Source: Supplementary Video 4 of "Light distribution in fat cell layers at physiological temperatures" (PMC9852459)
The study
The authors combine numerical models of light passing through layers of fat cells with optical coherence tomography of human and pig fat slices and microscopy of abdominal fat in living, anaesthetised white rats.

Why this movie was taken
It appears to belong to the rat microscopy. Abdominal fat was drawn out by laparotomy and filmed with a monochrome camera through a 10x objective, without fluorescent labels; grey level is simply light reaching the camera. In the back-reflectance set-up the fat lay on a steel surface and was lit by white light, a 517 nm green LED or a 632.8 nm He-Ne laser. Some recordings include hot saline (50 °C), pressing with a 200 µm fibre tip, or the optical clearing agent PEG-300. The caption gives only the video number, so the light source, imaging mode and any treatment here are uncertain. Single panel; the back-reflectance videos were recorded at 25 frames per second; no clock or scale bar.

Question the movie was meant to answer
How is light distributed over a layer of living fat cells, and does the image change during the recording?

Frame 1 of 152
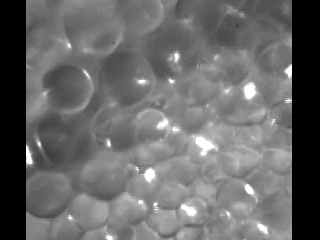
This is white abdominal fat from a living rat, a tissue built to store energy. In white adipocytes generally, one triglyceride droplet fills nearly the whole cell, pressing the cytoplasm and nucleus into a thin rim; insulin favours filling of the droplet, while adrenergic signals drive lipolysis, and capillaries in the sparse matrix between cells carry the fatty acids away. Because lipid bends light more strongly than the watery fluid around it, each cell can act as a small ball lens. The experiment asks how a layer of such lenses distributes light, and whether that pattern shifts as cells deform, warm, leak lipid or lose their index mismatch with the surroundings.

At the start the adipocytes look intact and lipid-filled: they have smooth, closed outlines, stay round where loosely packed and flatten against neighbours where crowded. They differ severalfold in size, probably reflecting different lipid loads, though overlapping depths also contribute. Their interiors are even and grey, as expected of a homogeneous droplet, while rims and small saturated patches return most light. Those patches could be surface reflections or light focused by cells and returned from the steel; one frame cannot separate these. I see no spilled oil, and no vessel or blood flow can be identified.

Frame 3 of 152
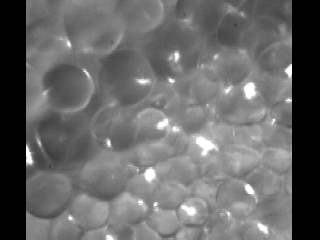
The fat layer seems to have been nudged slightly rather than remodelled. Every adipocyte I can follow keeps its neighbours and its closed, lipid-filled outline, but between the second and third frames the large dark cell near the middle and some neighbours shift very slightly, and the bright patch on that cell lengthens along its surface. A small tilt or focus change of a curved cell could redirect light this way without any change in its lipid. The largest patches hold their place and form.

The tiny dark specks shift together against the cells, so they are probably dust on the optics, with the tissue moving under a stabilised picture. Breathing or pulse in the living rat would be a plausible source, but handling is equally possible. At 25 frames per second, if that applies, this is under a tenth of a second, too brief for lipolysis to visibly shrink a droplet. I see no rupture or leaked lipid.

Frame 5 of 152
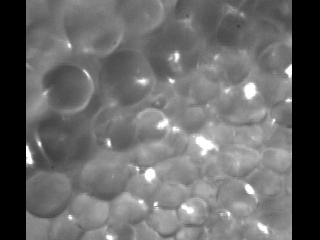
The fat layer has swung back, with no sign that the adipocytes are changing their lipid content. The dust specks, which had stepped one way against the cells, now return and overshoot in the opposite direction, so the tissue is rocking relative to the optics; no steady one-way drift shows yet. Pulse, breathing, handling or vibration of the preparation could each do this, and one return stroke cannot separate them.

Light follows the swing. On the large dark cell near the middle, the patch that had lengthened is compact again, and the small glint beside the large saturated patch at upper right shrinks to about half its previous area. In the overlapping cluster next to it, the dark cell shows a sharper left edge where it meets its neighbour, while the large cell just below keeps its outline and its bright patch. A slight tilt or focus change between stacked cells would do all of this, since each droplet also bends light coming from the cells beneath it. Changes that reverse this quickly fit a passing change of angle better than lipid loss.

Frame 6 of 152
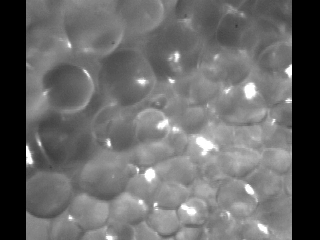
The adipocytes again keep their shape, neighbours and lipid-filled outlines, so the tissue is still being rocked rather than changed. The dust specks have reversed again relative to the cells, coming back across most of their last step. Two reversals within a few frames, about a tenth of a second at 25 frames per second, would be too quick for breathing, so a faster driver such as a pulse or vibration of the preparation is more likely.

In the overlapping cluster, the dark cell's left edge, which had just sharpened, has blurred back into its neighbour, and the glint beside the large saturated patch enlarges again, while the large cell below keeps its contour and its bright patches hold their places. An edge that comes and goes within a frame cannot mean a droplet has shrunk or a membrane has moved. Slight tilt or defocus between stacked cells during the rocking would explain it, though frame-to-frame image processing may add to it, since fine horizontal streaks appear at some rims. I see no rupture or released oil.

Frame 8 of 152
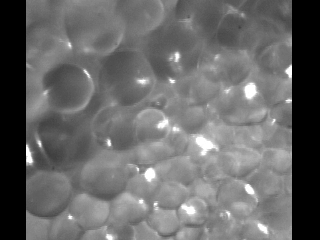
The adipocytes stay full and in place while the layer rocks. The dust specks barely move against the cells at first, then jump back the opposite way, a clear return stroke. The strokes so far repeat about every third captured frame, which would be roughly eight per second at 25 frames per second. That is too fast for breathing, and fast for a rat heart under anaesthesia, so vibration of the preparation is a candidate beside the pulse.

Light at some surfaces keeps time with the strokes: the glint beside the large saturated patch shrinks to about half its area as the tissue jumps back. In the overlapping cluster the dark cell's edge shows no lasting displacement. The rim of the cell at the tissue's far right looks fainter, which a brief loss of focus would explain. The main bright patches persist on the same cells, so the curved, lipid-filled surfaces that set the light pattern have probably not changed shape much. I see no cell shrinking, rupturing or releasing oil.

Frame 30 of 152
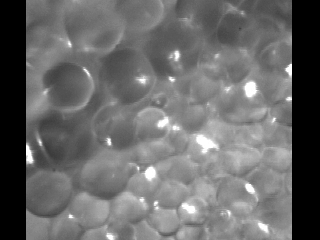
The fat layer rocks to and fro while drifting slowly. Against the dust specks the cells swing once every three captured frames, which would be about 8.5 cycles per second at 25 frames per second. Under the rocking, the whole layer has moved a little farther from its frame 8 position, by under a tenth of a large cell's width.

A heartbeat is unlikely to drive the rocking. Wistar rats under surgical anaesthesia averaged about 210 to 400 beats per minute, or 3.5 to 6.7 per second (PMC4363998), and breathing is slower still. Other recordings from this study show nearly the same rhythm, which suggests vibration of the set-up; a faster vibration sampled too slowly by the camera would look the same.

The adipocytes keep their neighbours, sizes and closed outlines, and the spacing between the upper, central and bottom-row cells hardly changes, so they are carried along almost as one body. The glint beside the large saturated patch and the dark cell's edge in the overlapping cluster come and go in step with the rocking, as expected if curved droplet surfaces tilt or refocus. The main bright patches stay on the same cells, so I see no sign of leaked lipid, clearing or a lasting change in how the layer distributes light.

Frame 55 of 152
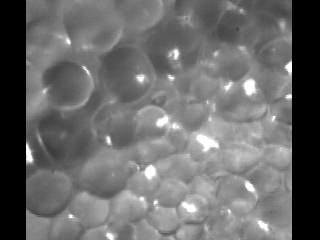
The layer goes through a slow stretch and recoil under its fast rocking, and the adipocytes stay intact throughout. The upper-left and upper cells first move away from the bottom row (about frame 33), come back past their starting spacing (about frame 44), and are moving away again at frame 55. The tissue also sways sideways over the same frames. The change in spacing is only a few percent of a large cell's width, no cell changes neighbours, and the strain reverses, so soft droplets and matrix are behaving elastically rather than creeping.

Each stroke lasts about 0.4 s if the camera ran at 25 frames per second. A breath of an anaesthetised rat can last about 0.9 s (PMC11979124), so breathing could drive this slow cycle; handling cannot be excluded.

Light follows the strain. The glint beside the large saturated patch grows as the layer stretches, stays small while it is relaxed, and grows again; a narrow glint beside a neighbouring cell does the same. Such reversals fit tilting or refocusing of curved droplets, not lipid loss. The main bright patches remain on the same cells, with no visible clearing or oil release.

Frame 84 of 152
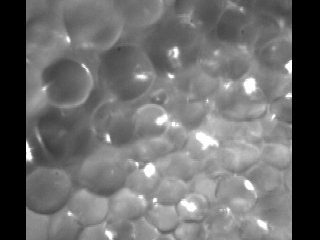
The layer stretches to a peak and then partly recoils. Just after frame 55 (frames 56 to 61) the upper and left cells lie farthest from the bottom row; by frames 77 to 84 much of that extra spacing has closed, and only a slight residue remains among the central cells. The whole layer meanwhile travels on relative to the optics. Cells keep their neighbours and closed outlines, so matrix and soft droplets take up and release the strain together.

The glint beside the large saturated patch and the narrow glint at the nearby cell boundary enlarge with the stretch and shrink again as it relaxes, still flickering with the fast rocking. The large dark cell near the middle returns light mostly as a flattened streak from about frame 57 to 78, then alternates between flat and compact. Changing tilt or focus of a curved surface explains this better than lipid loss.

The fast rocking keeps its rhythm of one swing per three captured frames. I see no released oil, and no general clearing that would suggest a falling index mismatch.

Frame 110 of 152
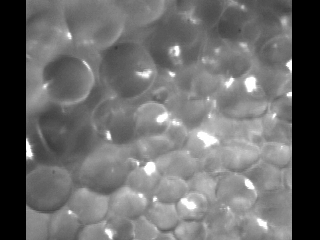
The fat layer now takes its largest stretch so far, spread across many cells. Since frame 84 the large, loosely packed adipocytes at upper left have moved farthest from the bottom row, by about 5 percent of a round cell's width, the large dark cell about half as much, and the central cells less again; the upper right hardly changes its spacing. That gradient fits soft cells and matrix yielding gradually, or a slight turning or tilting of the layer, rather than one lobule sliding past another. The outlines stay closed and the neighbours unchanged, with no measurable shrinkage.

The tilt or depth of some cells has probably changed along with the strain. The glint beside the large saturated patch, smaller at frame 84, is now roughly twice as large and elongated, and the narrow glint at a nearby cell boundary has strengthened again beside its neighbour. Both grow as the spacing opens and still dim once in each rocking cycle, so they follow the motion. Small tilts or focus shifts of curved, lipid-filled surfaces can redirect light this way; a local change in fluid or refractive index is possible, but I see no general clearing or spilled oil. The main bright patches persist, so light has been redistributed locally.

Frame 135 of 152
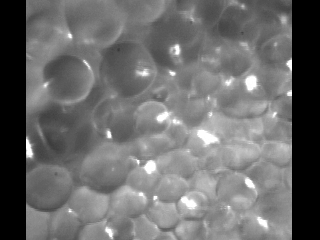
The fat layer holds its stretch while the whole sheet keeps travelling slowly and rocking. Since frame 110 the upper, middle and bottom-row adipocytes keep nearly the same spacing, although all of them have moved on together. The strain has therefore levelled off without the tissue coming to rest. The soft droplets and matrix have probably reached a near balance with the load, though a pause in handling would look the same.

The glint beside the large saturated patch is bright and elongated in most of the latest frames, but turns smaller and dimmer in the two where the dust specks jump farthest against the cells. This coupling supports brief tilting or defocus of a curved droplet surface over lipid loss or a change in the surrounding fluid.

The paired glint at the nearby cell boundary persists but weakens in those same two frames, so it too moves with the tissue. The main patches persist. Outlines stay closed and neighbours unchanged, without visible oil release or general clearing.

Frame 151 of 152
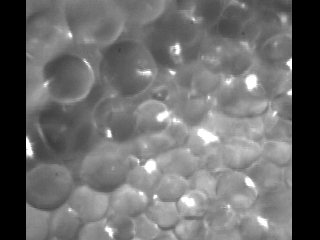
The adipocytes stay full and keep their neighbours to the end, and the layer recoils slightly in the last image. Through frame 148 the spacing resembles frame 135. In the final captured image the upper-left cells, the large dark cell and, less clearly, the central cells come back toward the bottom row, by about 2 percent of a round cell's width for the farthest. The bottom row moves up at the same time. The clip ends too soon to tell one rocking stroke from the start of a slower relaxation.

The glint beside the large saturated patch shrinks by about a third and the paired glint weakens as the spacing closes, again linking local light to motion. The small dark body in the central matrix shows a bright point again, as it has on and off since the start, probably by refocusing. The main bright patches shift by no more than about a pixel in this last step, so whether they follow their cells cannot be judged from it. The round cell's width differs by less than 1 percent from the start of the movie. I see no measurable lipid loss, oil release or general clearing, though this cannot exclude slower metabolic change.

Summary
White adipocytes store triglyceride in a droplet that nearly fills the cell. The droplet is soft, so it yields to force, and its curved surface and high refractive index redirect light; in other work, fat cells act as a cascade of small lenses (PMC9188595). In this movie the adipocytes stay closed, full and beside the same neighbours while the layer moves. It covers about 5 s if captured at 25 frames per second, because every sixth frame of the file is a repeat.

Three motions overlap. Most movement is bodily: the layer travels about a third of a round cell's width relative to the optics. A fast rocking repeats every three captured frames, about 8.5 per second. That exceeds heart rates reported in anaesthetised rats (PMC4363998), and other recordings of the study share it, so vibration is likelier than pulse. A slower stretch and recoil separates the upper-left cells from the bottom row near frame 33, closes near 44, opens near 59, partly closes by 84, then opens most between frames 84 and 106 (about 2.8–3.5 s) and holds until a small recoil in the last image. Breathing, settling or handling could drive it. The strain is a few percent at most and largely reversible in the first half. The round cell's width differs by under 1 percent between start and end, and no oil escapes. Slower lipolysis cannot be judged.

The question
The movie answers partly. Frame 1 shows light spread unevenly: droplet interiors are fairly even, while rims and small saturated patches return the most. Frames 30, 110 and 151 show the main patches travelling with their cells, so the broad pattern persists. Average returned light rises only about 3 percent.

Locally the image does change, in step with motion. The glint beside the large saturated patch and the narrow glint at a nearby boundary enlarge whenever the layer stretches (about frames 35, 60 and 100–125), shrink when it relaxes, and dim once in each rocking cycle. The large dark cell's patch alternates between flat and compact. Tilt or focus explains this best. Saturation and unknown treatment prevent measuring intensity or separating surface reflection from focusing.

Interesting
Large, round, loosely packed adipocytes lie at upper left, while smaller, flattened cells crowd the lower right. This could reflect regional lipid load or matrix density, although depth may exaggerate it. The pattern is clear, its cause uncertain. Optical sectioning with lipid and membrane dyes would test it.

The layer stretches unevenly while neighbours stay together, and small glints report the stretch closely. Matrix stiffness or cell packing could set how strain spreads, but rotation or unequal depth could mimic it. Confidence in the strain's cause is low to moderate. Controlled stretching with collagen imaging, before and after mild collagenase, would test the matrix's role; recording breathing and heartbeat alongside would identify the driver.

A small dark body sits among the central adipocytes, with a bright point that comes and goes from frame 1 to frame 151. It could be a small fat cell, a stromal or immune cell, or a vessel seen end-on. Its presence is fairly certain, its identity is not, and the bright point is probably refocusing. Nuclear, lipid, macrophage and endothelial labels would separate these.

